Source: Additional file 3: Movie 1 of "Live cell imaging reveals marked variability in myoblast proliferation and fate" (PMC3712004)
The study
The authors use live cell imaging and manual lineage tracing to follow individual cells of the C2 mouse myoblast line in culture, first in high-serum growth medium and then in low-serum differentiation medium (2% horse serum), which is used to induce muscle differentiation.

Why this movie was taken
It is an example of the raw recordings used for tracking. EGFP-expressing C2 cells (lentivirus, constitutive EF-1α promoter) were mixed 1:4 with unlabelled C2 cells, so only a minority of the cells present are visible. EGFP marks the labelled cells and is not a reporter of differentiation. Single panel, greyscale EGFP fluorescence, 10× objective, in an incubator microscope. Imaging began right after plating; one frame every 15 min for 60 h (240 frames): 24 h in growth medium, then 36 h in differentiation medium, so the change falls near frame 96. The caption mentions no IGF-I. No clock or scale bar is visible in the first and last frames.

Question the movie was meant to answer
What do individual labelled myoblasts and their progeny do over time, before and after the medium change?

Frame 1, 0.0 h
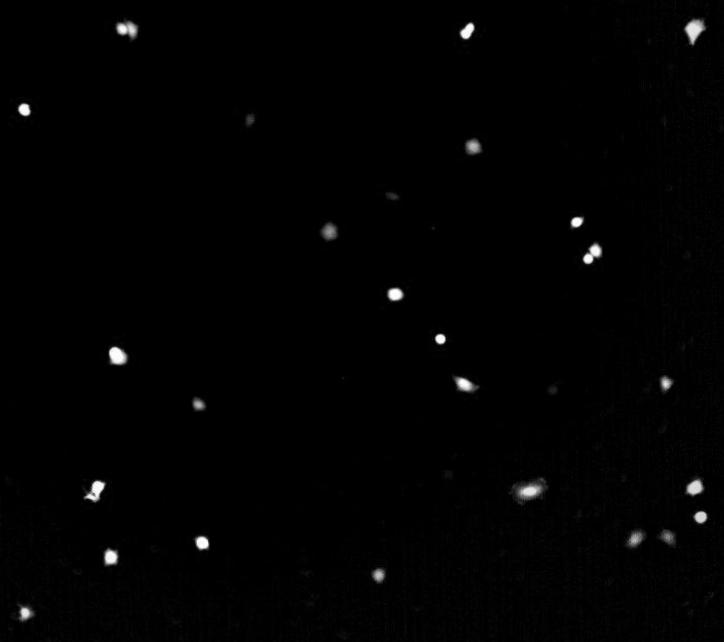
C2 myoblasts descend from satellite cells, the stem cells that repair adult mouse muscle. In rich serum, growth-factor signalling keeps them cycling and migrating, and holds the myogenic factors MyoD and Myf5 short of full activity. When serum falls, myoblasts typically either leave the cell cycle, switch on myogenin and p21 and fuse into multinucleated myotubes, or stay behind as undifferentiated reserve cells; some die. Following lineages asks how individual cells and their descendants divide between these fates. EGFP, made constitutively, only marks who is who, and most of the neighbours these cells will touch or fuse with are unlabelled and unseen.

At this moment the cells have just been plated and are still attaching. Most of the roughly 25 labelled myoblasts are compact and round, as expected after detachment, before integrin adhesions and actin have rebuilt a spread shape. A few are ahead: one is flattened with a broad, dimmer margin around a bright centre, and others are angular or put out short processes. Several sit in touching pairs, which could be recent sisters or incompletely separated clumps; one frame cannot tell. Brightness varies widely, probably through differing transgene expression and cell thickness or focus, so it says nothing about differentiation.

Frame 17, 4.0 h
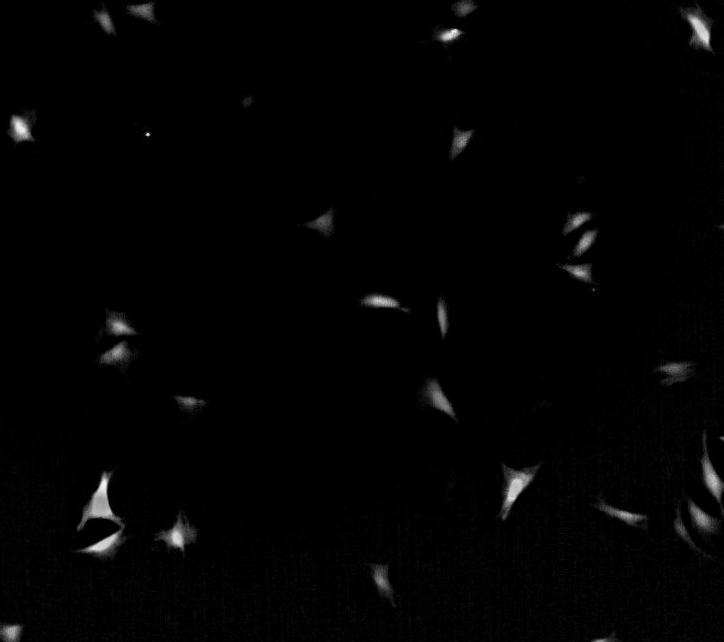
The myoblasts have finished attaching and are turning from round, suspended-looking cells into polarised, crawling ones. Nearly all have flattened into spindles, triangles or stars, most of the change coming in the first two to three hours. Integrin adhesions probably now anchor growing actin, with Rac-driven protrusion and Rho-driven contraction setting up a front and rear. The cell that was already flat at plating first ruffled around its margin, then settled into a broad end opposite a tapered one, yet barely moved: polarity is coming before much travel. Spreading cells dim because the same EGFP lies in a thinner layer.

The touching pairs have loosened into separate neighbours, and one apparently single cell on the left resolved into two by about 1.3 h. That could be a late cytokinesis or a clump coming apart; no rounding was seen beforehand to settle it. I see no unambiguous new division, which fits cells still recovering from plating.

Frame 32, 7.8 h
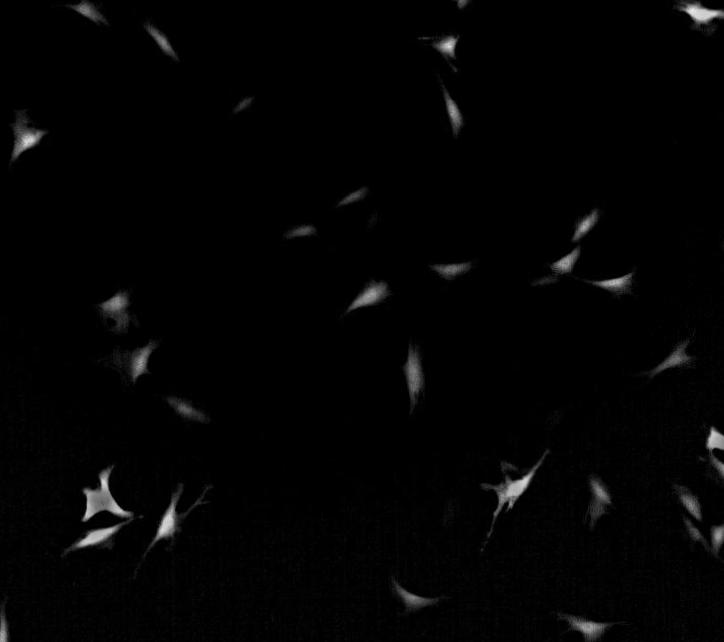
The culture is now clearly cycling as well as crawling. The dim triangular myoblast in the upper middle rounded up between 4.5 and 5.3 h into a bright two-lobed figure, consistent with anaphase or telophase, and by 6.0 h two small spindle daughters were moving apart. It was probably already past S phase when plated, with rich serum supporting its cycle. A bright double body in the lower-right group at 7.0 h probably marks a second division. EGFP brightens as the cells round because they thicken.

The bright triangular cell at lower left became a sphere at 7.0 h, yet by 7.8 h looks like a single spread body in the same place. Rounding suggests mitosis, and retained adhesion fibres could guide respreading. However, its daughters may overlap, or cytokinesis may have failed; later frames must decide.

Meanwhile its star-shaped neighbour stretched into a long spindle with branched processes, and other interphase cells turned and crawled, mostly about a body length or less. None visibly fused.

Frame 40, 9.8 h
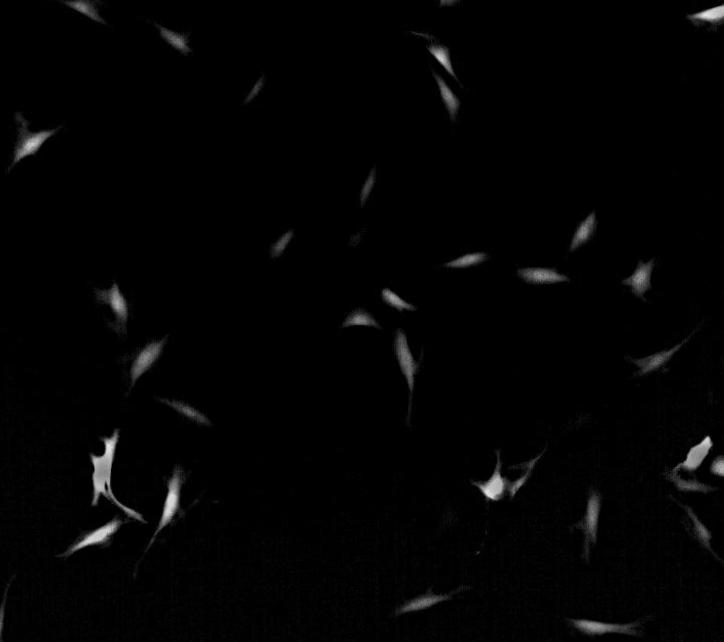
The myoblasts are still proliferating in rich serum, and one complete division is now clear. The central teardrop-shaped cell drew into a bright compact oval by 8.0 h, was two-lobed at 8.3 h and had separated into daughters by 8.8 h. Each daughter then flattened and elongated over the next hour. The fast part is probably adhesion loss, cortical tension and ring constriction; rebuilding adhesions is slower.

The lower-left cell did divide: its apparently single body opened into a short spindle and a long curved partner by 8.0–8.5 h. Overlapping daughters, rather than failed cytokinesis, best explain the earlier view. By 9.5 h they touch again, but a gap remains between them at 9.8 h, so contact rather than fusion is the better reading.

The branched cell at lower right gathered its cytoplasm into a bright compact body, with a dimmer forked process still joined at its base. Its long lower process thinned to a faint, beaded remnant, as a retracting tail does.

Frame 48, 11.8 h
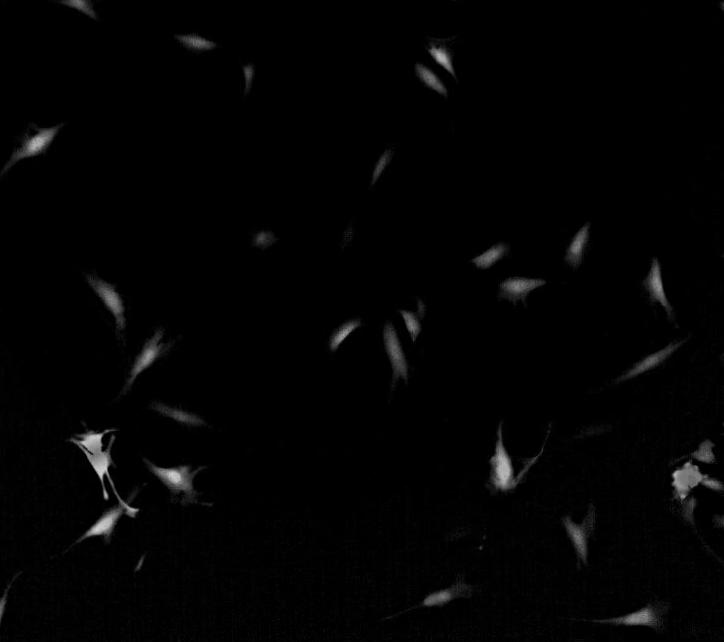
The myoblasts spent most of these two hours in interphase, repolarising and crawling in rich serum. One cell at the right edge probably divided: it was a bright sphere at 10.0 h and pinched at 10.3 h, and a dim body was respreading inside the field by 10.8 h, its partner probably lying beyond the edge. The spindle beside the bright lower-left cells abruptly lost its long tail between 10.0 and 10.5 h, shortened and spread into a star, leaving a small EGFP-filled fragment behind. Myosin contraction probably tore a tail whose adhesions released too slowly. The bottom-right cell reversed its outline, now with a broad front toward the right edge and a thin tail behind, as Rac-driven protrusion at a new front would produce.

The central daughters moved apart, one coming alongside another spindle. The small cell to their upper left became compact by 11.5 h without brightening, so it may be turning rather than entering mitosis.

The branched lower-right cell drew in its dim arm, which thinned into a process joined at its base. The bright right-edge cell spread and ruffled among dimmer neighbours, but overlap hides their lineage and gives no evidence of fusion.

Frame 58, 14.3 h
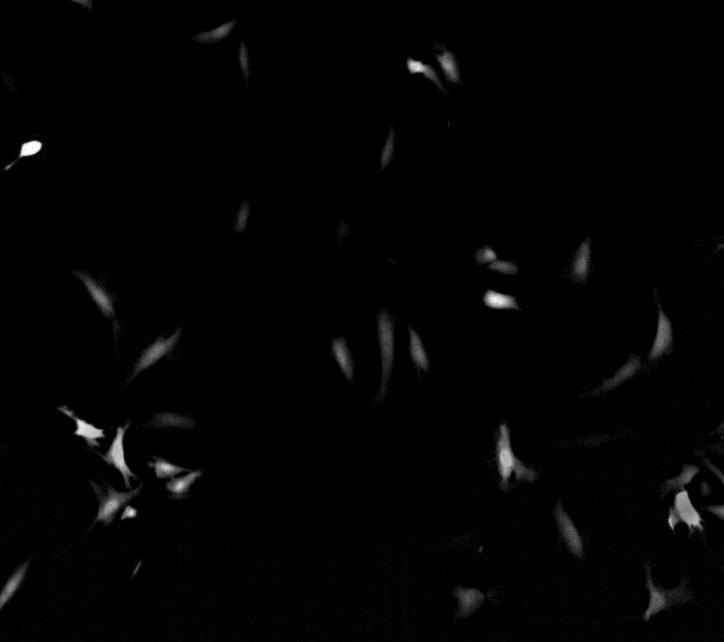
A burst of mitosis runs through the culture: rich serum is still driving myoblasts through G2/M. The star-shaped cell at lower left and the upper of two neighbours right of centre were both spread at 13.1 h and bright, two-lobed figures by 13.6 h, and each had separated, respreading daughters by 14.3 h. Losing a tail therefore did not stop the star-shaped cell from cycling. Cdk1 probably drove the rapid adhesion loss and cortical rounding, and RhoA then drove furrowing.

One of the top pair rounded by 13.8 h and was two bright spheres at 14.1 h, so it divided too. The left-edge cell has just become a bright oval with one trailing fibre, and the lower neighbour right of centre has also compacted; both are probably entering mitosis. This clustering could reflect partial synchrony from plating, or chance.

The small upper-left cell re-elongated without rounding up, supporting turning. The two bright lower-left cells have parted again, further evidence against fusion. The bulbous end of a long process from one of them pinched off between 13.3 and 14.1 h, leaving a compact bright body beside the cell it had touched, probably a torn-off piece of cytoplasm.

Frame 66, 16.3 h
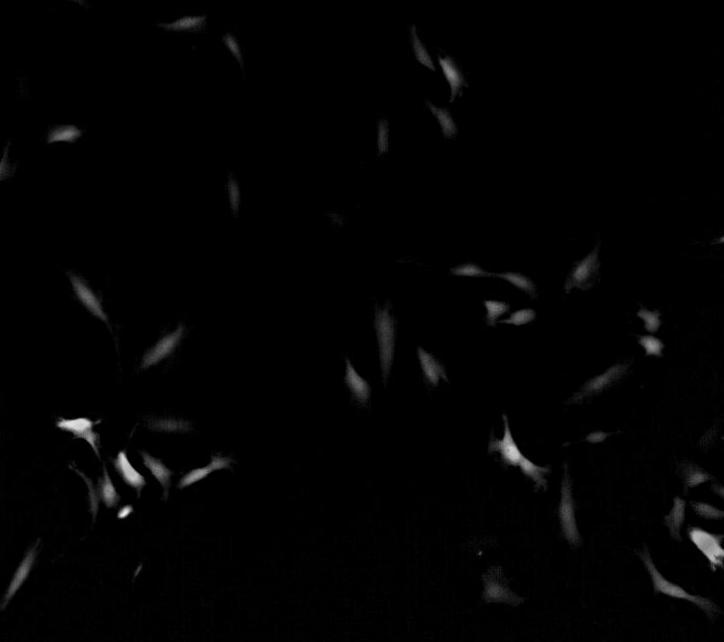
The wave of mitosis continues, and the cells suspected of entering it have now divided. In the lower cell right of centre, the compact body became two-lobed at 14.6 h and gave separated, spread daughters by 16.3 h. The left-edge cell resolved by 15.1 h into two elongated daughters lying along its old trailing fibre, then drew apart. That suggests the retained adhesive track guided respreading, as in other cultured cells. The new daughters in the top group have spread and moved apart, so three cells now lie there.

The curved cell on the right shows the full sequence: it withdrew its long process by 15.1 h, was a bright teardrop at 15.3 h, two-lobed at 15.6 h and separate daughters by 16.3 h. Below it, a dim spindle has just contracted to a compact body with thin processes, possibly entering mitosis.

Earlier daughters have resumed polarised shapes. Two right of centre are joined by a fine strand, either renewed contact or a leftover bridge; their distinct bodies give no evidence of fusion.

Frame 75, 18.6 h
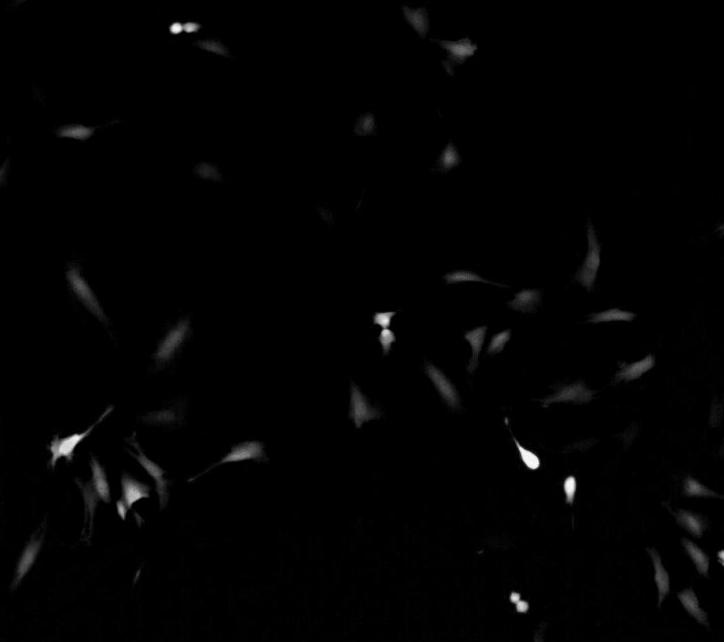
Mitosis surges again: the myoblasts keep committing to division in rich serum, and at least five are rounded or splitting at 18.6 h. The bottom-right cell shows the sequence best: a bright teardrop on one retraction fibre at 17.1 h, two-lobed at 17.3 h, then an elongating body and two daughters drawing apart by 18.1 h. The tall central spindle rounded by 18.1 h and is now furrowed. The upper-left and bottom cells, still broad and dim at 18.1 h, are already paired bright lobes, so rounding, anaphase and furrowing fit largely within about half an hour.

The branched lower-right cell and the spindle below it have collapsed into bright bodies with trailing fibres, probably before anaphase.

The suspected mitotic dim spindle re-extended by 16.6 h without brightening; two faint bodies now lie nearby, so division remains possible. The strand-linked pair has parted, again arguing against fusion.

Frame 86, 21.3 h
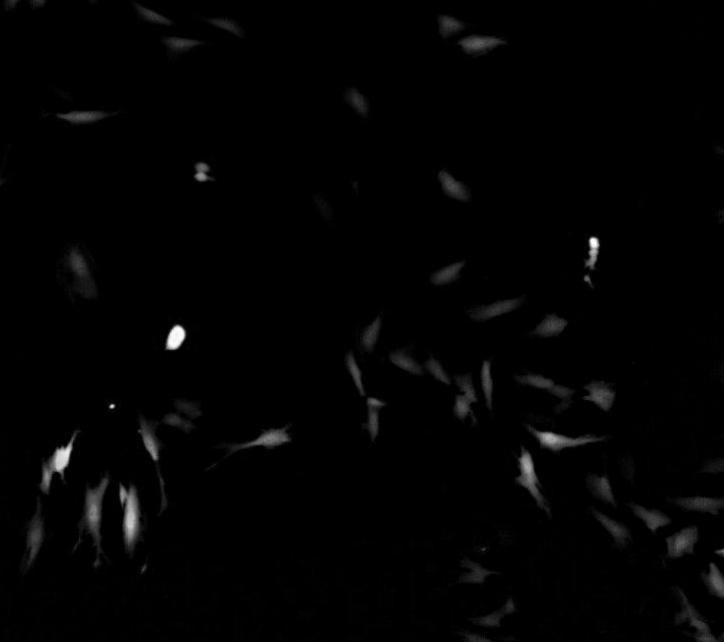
The myoblasts are still passing through mitosis one after another, driven by rich serum, and labelled cells have roughly doubled since plating, although migration across the field edges also affects that number. The branched lower-right cell became two lobes by 18.8 h, merged in outline as its daughters respread at 19.6 h, then separated. The spindle below it also divided.

The central triangular cell was spread at 19.6 h and two-lobed by 20.1 h, so rounding and furrowing again took about half an hour. Its sister from the 8.3 h division split at about 20.5 h, so both completed a cycle in about 12 h and stayed nearly in step. A broad cell right of centre and a dim lower-left cell also divided. At 21.3 h the dim upper-left cell is splitting, and a left-hand spindle has rounded up, probably entering mitosis.

The tall right-hand cell collapsed by 20.8 h into a beaded column: late division along retraction fibres, or apoptotic blebbing. Later frames must decide.

The brightest lower-left cell shed its long process by 20.1 h; the stranded fragment later shrank to a dot, as membrane-bound cytoplasm would on losing its adhesions.

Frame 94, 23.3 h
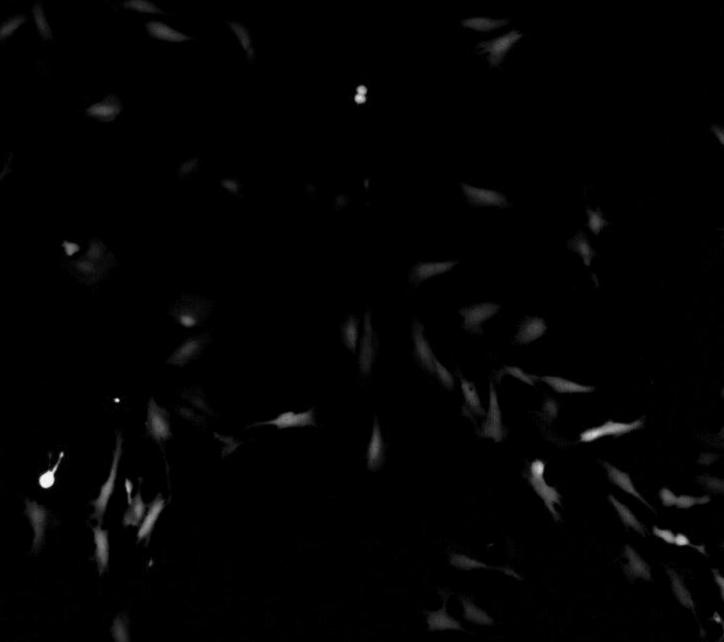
The myoblasts are still going through mitosis in rich serum just before the medium change. The tall right-hand cell did divide: its beaded column opened into two dim bodies by 21.6 h, which later spread separately. Respreading survivors argue against apoptosis, so the beads were probably daughters and cytoplasm on retraction fibres.

The rounded left-hand cell was two-lobed at 21.6 h and had flattened daughters by 22.1 h. The broad dim cell above it also divided, but one daughter flattened quickly while its sister stayed small and compact, perhaps through uneven adhesion; this says nothing about fate. Two lower-left neighbours rounded together by 22.1 h and respread as daughters by 23.1 h, consistent with shared cycle timing or chance.

The top central cell is now splitting, and two lower-right cells are elongating after rounding. The brightest lower-left cell has just become a sphere on a retraction fibre, probably entering mitosis. A process left behind by the long central-left spindle may be a torn tail or a dim neighbour.

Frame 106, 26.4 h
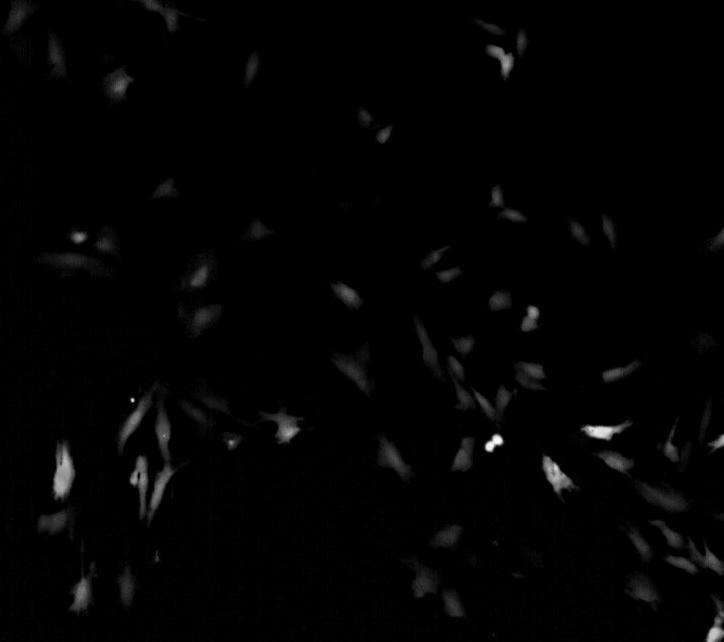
The medium change falls at about 24 h, yet the myoblasts keep dividing. Probably these cells were past the restriction point before serum fell, so they can finish S, G2 and M without further mitogens; arrest should appear only as daughters reach their next G1. The EGFP-covered area fell by about a sixth in one frame at 25.6 h and recovered within an hour, perhaps a disturbance from the exchange itself.

The brightest lower-left cell furrowed by 24.4 h, and its elongated daughters then slid side by side. A notch still divides them at 26.4 h, so overlap reads better than fusion. Followed back, its lineage runs to the 7–8 h division, so this cycle took roughly 16 h, against about 12 h for the central sisters.

Right of centre, several cells divided in turn between 24.4 and 25.9 h, and another, round at 25.9 h, is now two-lobed. Both cells at the top divided, about an hour apart.

Two lower-left spindles joined by a thin strand parted by 24.9 h. The suspected torn process beside the central-left spindle persists as a compact body, favouring a dim neighbouring cell. I see no sign of differentiation yet.

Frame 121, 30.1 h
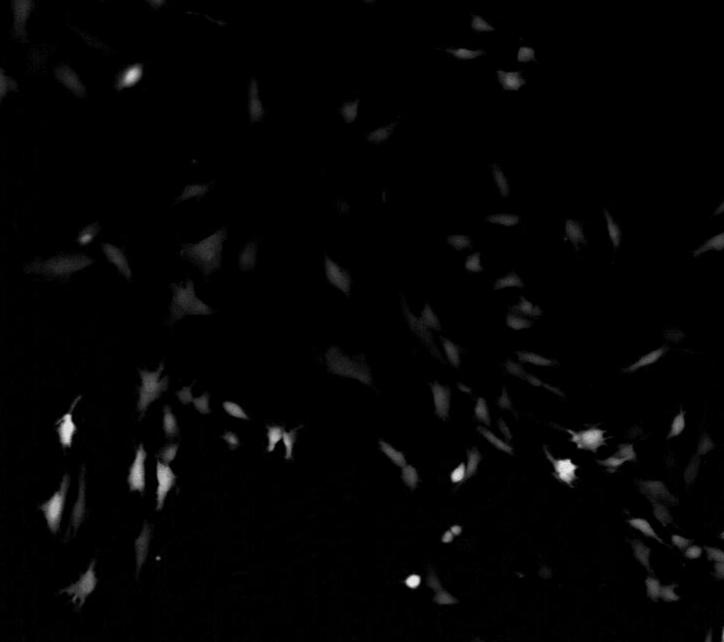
The myoblasts are still dividing two to six hours after serum was lowered, as expected if these cells had already passed the restriction point. S, G2 and M typically last longer than this, so it does not mean they ignored the change. The bright star-shaped cell beside the lower-left group withdrew its processes by 27.6 h, was two-lobed by 28.1 h, and had respreading daughters by 29.6 h. One of the long spindles became two beads on a retraction fibre at 28.9 h, and its daughters respread in line, again probably following retained adhesions.

A dim neighbour and a lower-right cell split around 29.6 h. At 30.1 h a pair is separating at the bottom, while a sphere beside it and an upper-left oval are probably entering mitosis.

The bright lower-left sisters slid apart by 28.1 h, ruling against fusion. Two dim central-left cells flattened into broad triangles without dividing, a shape change that does not by itself show differentiation. No cell-cycle exit can be read yet.

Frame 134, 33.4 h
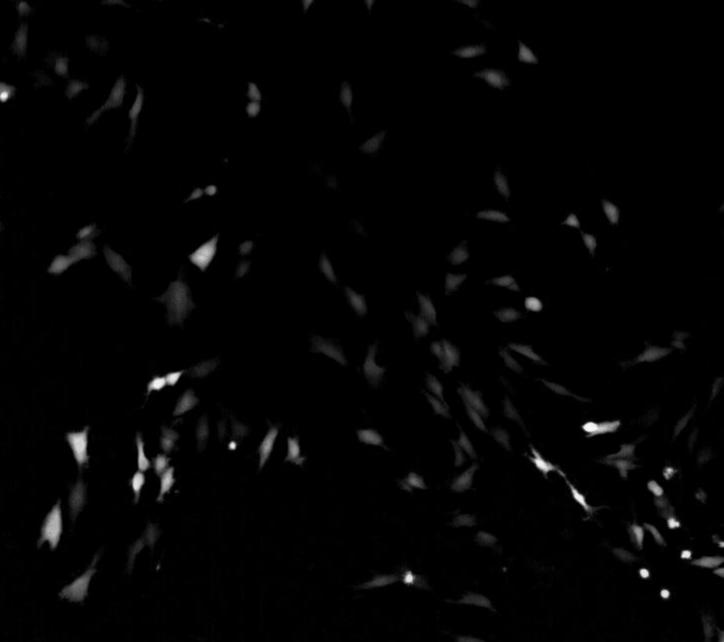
The myoblasts are in another burst of mitosis six to nine hours after serum reduction, and the first likely deaths appear among them. With cycles of roughly 12–16 h, daughters of the 13–18 h wave would divide about now, many probably committed to S phase before the change; residual serum could also help.

Of the two bright star-shaped cells at lower right, one rounded by 31.1 h and was two-lobed by 31.6 h, and its daughters are now stretched in line, joined by a thin strand. The other split by 32.9 h. The two bright lower-left neighbours divided about an hour apart, and the star-shaped cell above them is splitting.

The broad, dim central cell also divided, and one broad triangle has just contracted, so flattening did not mean cell-cycle exit.

Further to the lower right, one spread cell shrank to a sphere by 32.1 h and another is a sphere from 32.6 h. Neither has split or respread by 33.4 h, and a neighbour broke into a cluster of blebs at 33.1 h. Rounding this long, with blebbing beside it, reads better as apoptosis than mitosis. A small cell beside the lower-left group shrank over two hours to a bright bead without splitting; its fate is unclear. None visibly fused.

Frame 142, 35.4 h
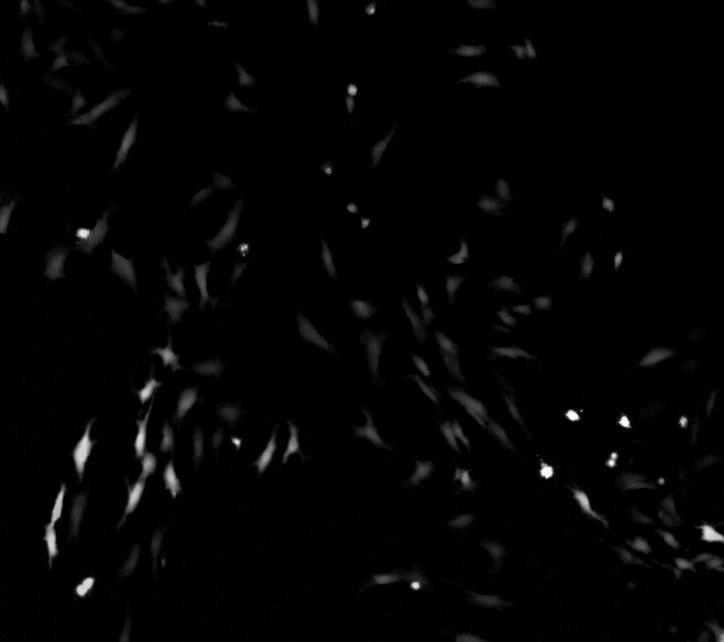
Cell death now runs beside mitosis, about 11 h after serum was lowered. Two lower-right spheres from the last interval lost their signal by 34.6 h, as dead cells would. Nearby, the two daughters of the bright star-shaped cell that split by 32.9 h had stretched apart by 34.1 h, then both collapsed between 34.6 and 35.1 h into small, intensely bright, irregular bodies. That is far too soon for another cycle, so apoptotic contraction is the better reading, perhaps as survival signalling from serum growth factors falls. Their near-simultaneous collapse hints at shared inheritance or environment. One of the in-line daughters has also rounded at 35.4 h, with specks around it suggesting blebs. A small central-left daughter born at 32.6 h has just collapsed into blebs while its sister stays spread.

Elsewhere, the cell cycle continues. Both broad triangular cells divided; the dim one rounded by 33.6 h, was two-lobed by 34.1 h and left flattened daughters by 35.1 h. The bright lower-left cell split by 34.6 h into aligned daughters. It was born at about 24 h, as serum fell, so it crossed most of G1 in reduced serum: 2% serum probably let it pass the restriction point. Its lower neighbour is a compact, apparently lobed oval, probably mid-division.

The small bead beside the lower-left group became angular, so it may be alive. I see no fusion.

